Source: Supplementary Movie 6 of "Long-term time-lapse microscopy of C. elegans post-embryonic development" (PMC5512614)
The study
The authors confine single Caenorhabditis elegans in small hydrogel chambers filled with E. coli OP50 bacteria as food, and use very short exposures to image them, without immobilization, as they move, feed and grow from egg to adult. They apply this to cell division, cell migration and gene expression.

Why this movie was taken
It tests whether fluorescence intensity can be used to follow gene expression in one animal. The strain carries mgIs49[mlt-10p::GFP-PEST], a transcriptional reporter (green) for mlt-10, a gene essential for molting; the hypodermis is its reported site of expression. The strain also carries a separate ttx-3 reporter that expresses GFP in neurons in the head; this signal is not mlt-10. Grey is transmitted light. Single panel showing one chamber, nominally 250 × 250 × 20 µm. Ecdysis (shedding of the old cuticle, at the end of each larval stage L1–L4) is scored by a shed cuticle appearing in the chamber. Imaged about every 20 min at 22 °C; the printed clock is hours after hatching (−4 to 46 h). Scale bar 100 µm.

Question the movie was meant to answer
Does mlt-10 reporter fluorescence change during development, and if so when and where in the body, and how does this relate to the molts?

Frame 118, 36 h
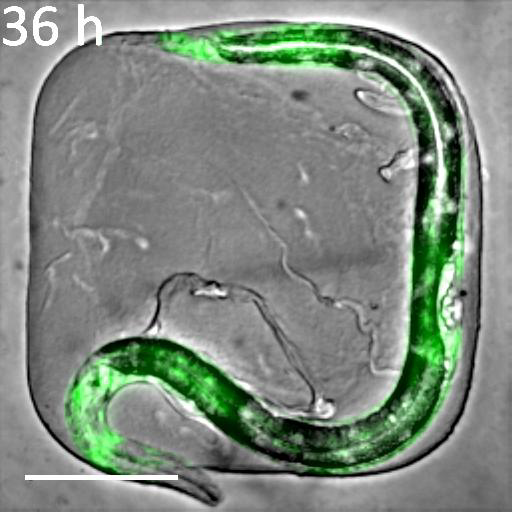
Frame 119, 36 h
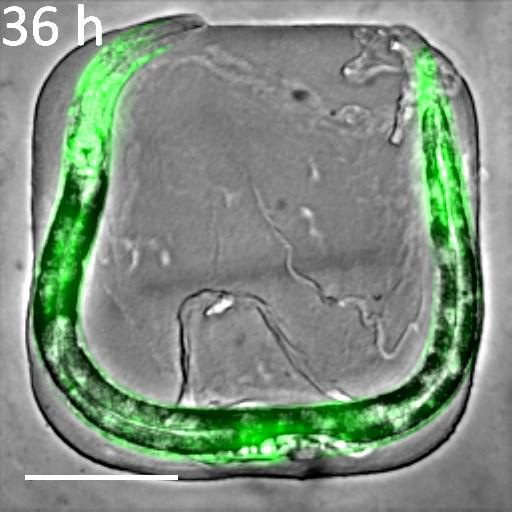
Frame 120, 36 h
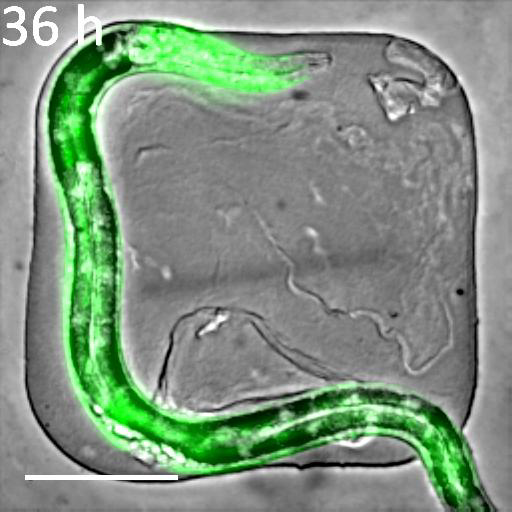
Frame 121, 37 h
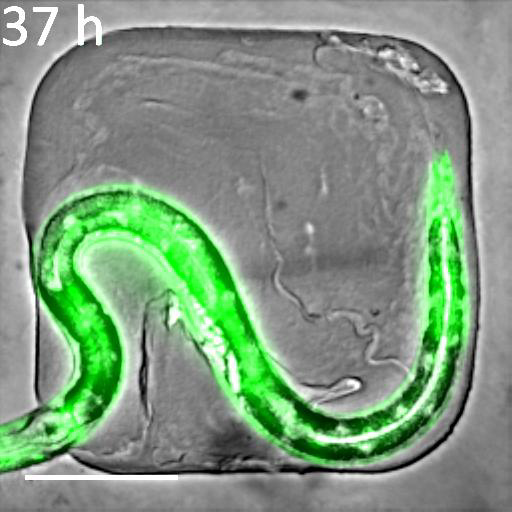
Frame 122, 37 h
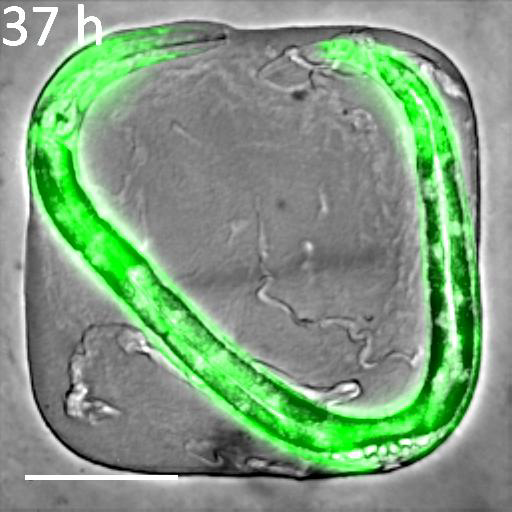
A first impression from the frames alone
Stable regional differences of reporter along what should be one syncytium. The trunk between vulva and tail carries about half as much signal as its neighbours for hours, keeps that position when the L4 rolls and gut and gonad swap sides, then dims first. At 42 h separate weak patches persist near the tail with clear trunk around them. From established knowledge, most of this skin is a single syncytium, hyp7, in which free GFP could spread. Persistent dips therefore imply local synthesis and PEST-driven loss faster than spread along the thin cytoplasm, unequal nuclei, or contributions from other cells. This would mean molting transcription is not uniform within one shared cytoplasm.

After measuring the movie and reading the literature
Patchy molting glow is mainly in the gut
In one worm the dim stretch of a molting-gene reporter between vulva and tail is real, but at peak most of the contrast lies over the intestine rather than at the skin edges, so it does not show that the shared skin cell is patchy.

Two limits come first. No gut marker or smFISH was available, so the source tissue is judged from shape. And everything measured comes from one animal, mostly one molt, on a clipped overlay.

The reporter marks each molt and is described as hypodermal. Most body skin is one syncytium, hyp7 (established knowledge), so a lasting dim stretch would be surprising if the light were skin.

The stretch is real. Between vulva and tail the gut-core signal is below the mean of its neighbours in 17 of 17 straightened L4 frames, across poses and rolls. At peak the ratio averages 0.59, near the first reader's 'about half'.

At peak, however, the contrast is mainly over the intestine. Bright bands have gut width and often a lumen notch. Dark gut pixels step from 220 to 121, 200, 90 and 210 along the body in frame 127. Flanks just outside the gut are nearly level (ratio 0.89), and the core dips more than the flank in 7 of 7 peak frames. A bounded rear-gut band also appears in 3 of 3 straightened L3 frames. Dark gut is unlit in 7 of 7 intermolt frames, so steady autofluorescence is out.

Evidence against: away from the peak the flank dips too, to about 0.3-0.45 in frames 118, 119, 122 and 132 and 0.11 in 133; in 122 and 133 it dips more than the core. Over 17 frames the core dips more in 13, less in 2, with 2 unusable. Clipping, gut glow and different timing could produce this, but I did not test which. A smaller real skin difference is therefore not excluded. The L4 gonad may also thin the gut there.

So the first reader's dip stands; its inference of unequal transcription within hyp7 is not supported. 'Contributions from other cells', which it listed, fits best. Whether the gut signal is native mlt-10 activity or transgene background is untested.

One residue: dip and rear zones reach half-decay at frames 131.0-131.9, other zones with a crossing at 133.2-133.9. This sits uneasily with the paper's uniform phase, but was measured in one of four molts.

Fig. 4a already displays the bands without comment. The nearest other paper I opened, on the same array, describes it as hyp7. The two original reporter papers could not be opened, so gut expression may be known. Other movies cannot test it.

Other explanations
1) Uneven hyp7 synthesis under one cytoplasm: disfavoured at peak (flank dip about 11%), but flank dips off-peak and posterior flank fades earlier leave a contribution open; black-level clipping and glow could make these too. 0.12 as main cause; not excluded as a smaller one. 2) L4 gonad displaces or thins evenly labelled gut or skin: dark gut pixels under it are also dim, and the L3 rear band abuts dim dark double-row gut; thickness not measured. 0.1 as main cause, probably contributes. 3) Uneven light or focus: pattern follows body position in different poses; no flat-field available. 0.03. 4) Steady gut autofluorescence: absent between molts. 0.02. 5) Display clipping alters ratios, especially off-peak, but does not make fixed bands. Overlapping, so not summed.

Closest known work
Nearest opened: PMC5512614 (source), whose Fig. 4a already shows the bands; it does not explain them and calls the phase uniform. PMC5144976 (opened): same mgIs49 array, cyclic in hyp7, citing Meli 2010; no gut or axial pattern in passages read. PMC4938646 and PMC5897031 (opened): use mgIs49 to stage molts; no tissue pattern in passages read. PMC9377799 (opened): mlt-10 transcripts peak late in each stage, no spatial pattern in passages read. PMC12621888/PMC13675006 (abstract only): INT1 differs from INT2-9, not mlt-10. PMC12673066 (abstract only): tissues show dispersed phases. PMC1233573 and PMC2869372 (original reporter papers) could not be opened, so gut expression may already be reported. Left as new: only the gut reading of the Fig. 4a bands, and a possible earlier posterior fade.

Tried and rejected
Automatic skeletons failed on walls and shed cuticles. Edge widths varied too much (4-22 µm, output truncated after frame 125) to rule on diffusion. Whole-width profiles show the dip but do not separate tissues. Choosing frames 123-129 as peak was made after seeing the profiles; off-peak frames weaken the flank result and are reported. Frame 136's midline is poor at the head. My earlier statement that the flanks stay level holds for the peak frames only.

